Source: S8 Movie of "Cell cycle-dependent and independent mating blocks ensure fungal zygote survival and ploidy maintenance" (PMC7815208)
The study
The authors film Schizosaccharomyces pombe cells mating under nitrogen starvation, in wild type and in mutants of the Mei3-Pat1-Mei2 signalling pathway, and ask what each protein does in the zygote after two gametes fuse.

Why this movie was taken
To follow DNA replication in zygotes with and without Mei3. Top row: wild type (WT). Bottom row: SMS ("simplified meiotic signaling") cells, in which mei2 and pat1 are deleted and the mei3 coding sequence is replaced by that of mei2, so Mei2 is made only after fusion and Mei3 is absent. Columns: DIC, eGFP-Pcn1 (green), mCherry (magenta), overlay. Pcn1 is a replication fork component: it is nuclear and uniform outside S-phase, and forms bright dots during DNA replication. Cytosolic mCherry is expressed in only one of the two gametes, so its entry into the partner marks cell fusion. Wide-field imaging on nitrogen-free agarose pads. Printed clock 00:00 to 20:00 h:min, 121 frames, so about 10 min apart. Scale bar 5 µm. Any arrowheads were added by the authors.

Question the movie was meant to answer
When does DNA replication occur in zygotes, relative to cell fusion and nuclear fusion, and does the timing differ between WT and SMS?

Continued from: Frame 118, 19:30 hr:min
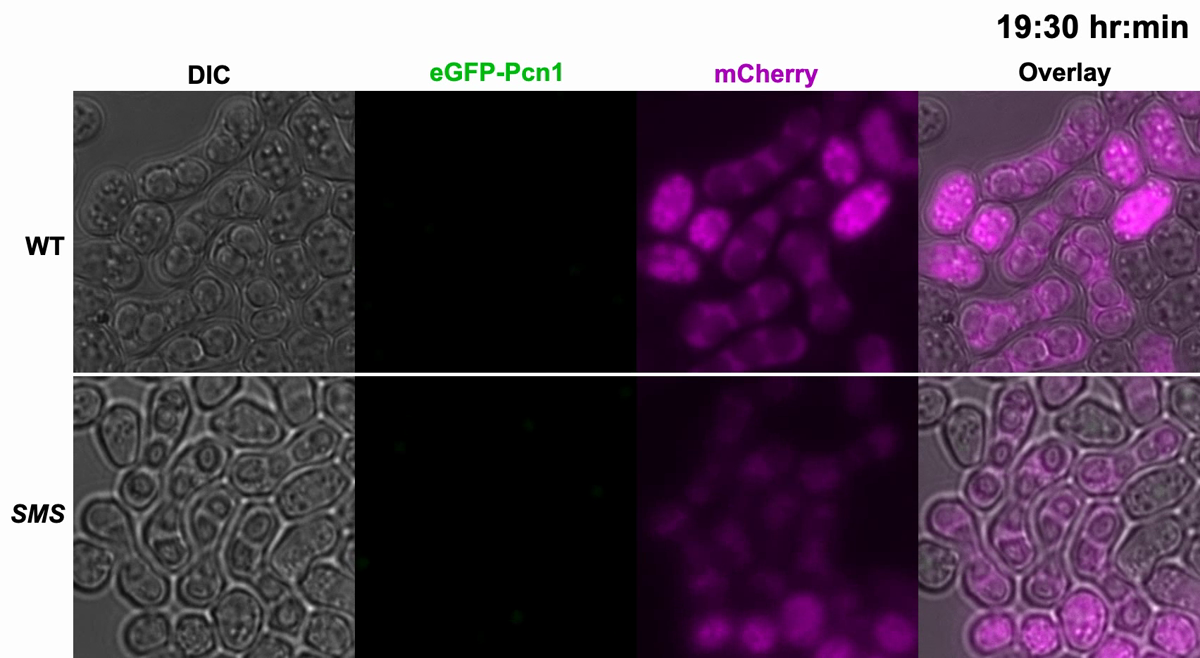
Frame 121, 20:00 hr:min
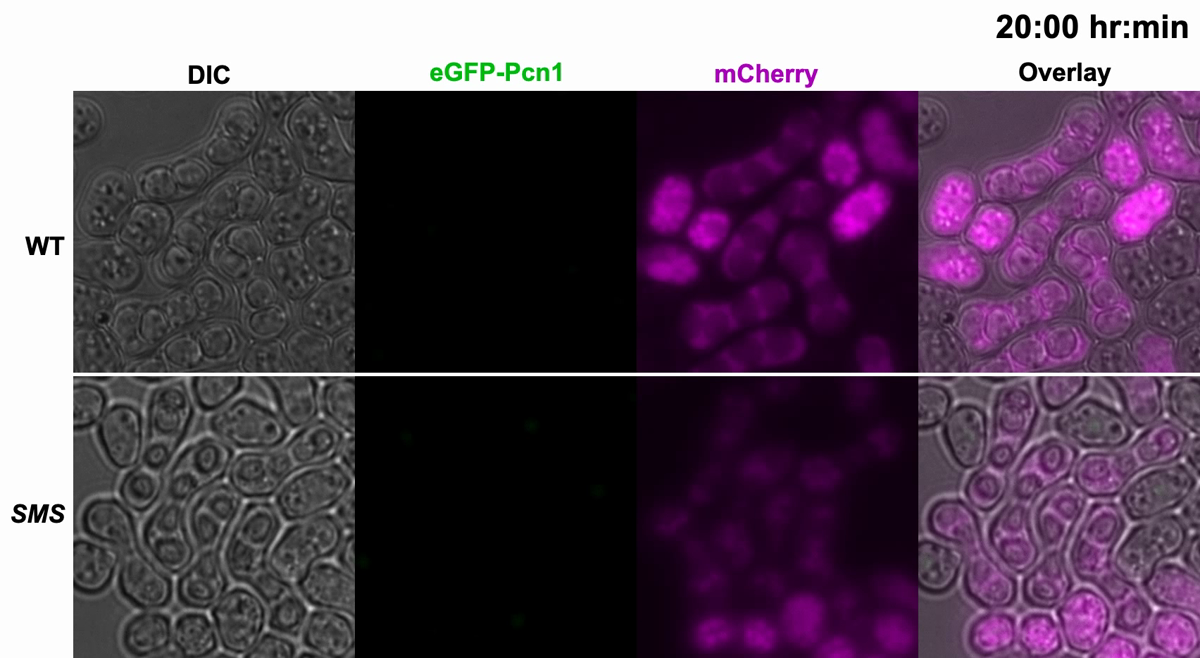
The zygotes of both strains did not visibly change in this last half hour: they remain closed asci with spores inside. In WT, the round bodies stay in place with residual mCherry around them, and SMS ascus walls still enclose their spore-like bodies; small differences in their outlines follow focus. Maturation or dormancy may continue inside, but DIC cannot show it. A trace of nuclear Pcn1 persists in a few unmated cells, without dots, so nothing suggests renewed replication, though so weak a signal cannot exclude it.

Taken together, the movie shows one visible premeiotic S-phase per zygote in both strains. In WT it begins 30–50 min after cell fusion, usually in nuclei that are still separate or just touching; in SMS it begins 60–110 min after fusion, usually once the nuclei have merged. The lag from S-phase onset to meiosis I is also longer in SMS, about 6.5–9 h against just over 5 h. With Mei2 made after fusion and Pat1 absent, Mei3 is therefore dispensable for replication and apparent sporulation, but it probably advances S-phase entry beyond simply freeing Mei2. Because SMS also changes when Mei2 is made and lacks Pat1, this comparison alone cannot assign the delay to Mei3.

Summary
Starved gametes stay unreplicated until mating: at 00:00 nearly all nuclei hold smooth Pcn1, and mCherry is confined to donor cells. Fusion mixes the cytoplasms, first in SMS (02:20) and then in WT (03:30), and zygotes then enter premeiotic S-phase, probably once Mei2 is active (freed from Pat1 by Mei3 in WT, newly made in SMS). Pcn1 dots appear in SMS from 03:20 and in WT from 04:00, while most unfused neighbours stay smooth. Each round lasts roughly 1.5–2 h and often ends with Pcn1 at one end of the nucleus, as reported for late-replicating rDNA (PMC4359684). Nuclei stretch, and one WT nucleus swaps ends (07:30–07:40), resembling horsetail movement. Faint Pcn1 bodies then reveal divisions: meiosis I at 09:10 to about 11:50 in WT and 09:50 to about 15:10 in SMS, with four bodies in the first WT zygote by 11:00. Rounded forespore-like areas appear from about 11:10 in WT and 13:10 in SMS. By 17:00 both strains hold spore-like bodies, which remain inside their asci at 20:00. Spore number and ploidy are unknown.

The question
The timing difference is visible; its cause is only partly resolved. WT zygotes show dots 30–50 min after mCherry entry (03:30 to 04:00; 04:40–04:50 to 05:30; 05:40 to 06:10; 05:50 to 06:30), in nuclei that are still separate or just touching. SMS zygotes take 60 min (02:20 to 03:20, nuclei a dumbbell), about 90 min in four others, and about 110 min in one, mostly in merged nuclei. So WT S-phase begins before or during karyogamy and SMS S-phase mostly as or after it finishes. Few zygotes and 10-min sampling limit precision. SMS also lacks Pat1 and makes Mei2 only after fusion. The study's companion movie of mei3Δ, mei2Δ and double-mutant zygotes is described as showing dots in mei2Δ but not without Mei3, which supports a Mei3 role in S-phase entry independent of Mei2.

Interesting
1. The SMS delay grows after S-phase begins. From first dots to meiosis I takes just over 5 h in four WT zygotes but about 6.5–9 h in SMS. Late S-phase entry alone cannot explain this; low Mei2, missing Pat1 or incomplete chromosome pairing might. The timing is fairly sure, the cause is not. Put mei2 under a stronger zygotic promoter, or restore Mei3 in SMS, and time both intervals.

2. The nucleus may plug the zygote's neck. The two halves stay unequal in mCherry for hours, then even out within about 20 min of the nucleus dividing (WT 09:10 and 11:00; SMS 11:40, 12:20, about 12:50 and about 15:10). The match in timing is clear, blockage is inferred. Photobleach one half before and after division, or move the nucleus aside.

3. Some apparently unfused cells showed bright, patchy Pcn1: SMS cells at 06:40–09:20 and 13:50–15:50, and two WT mCherry cells late on. The first resembled a full S-phase, ending with one bright end; the later ones may be Pcn1 clustering in failing cells. Add a second replication marker and a viability dye, and check whether such cells can still mate.

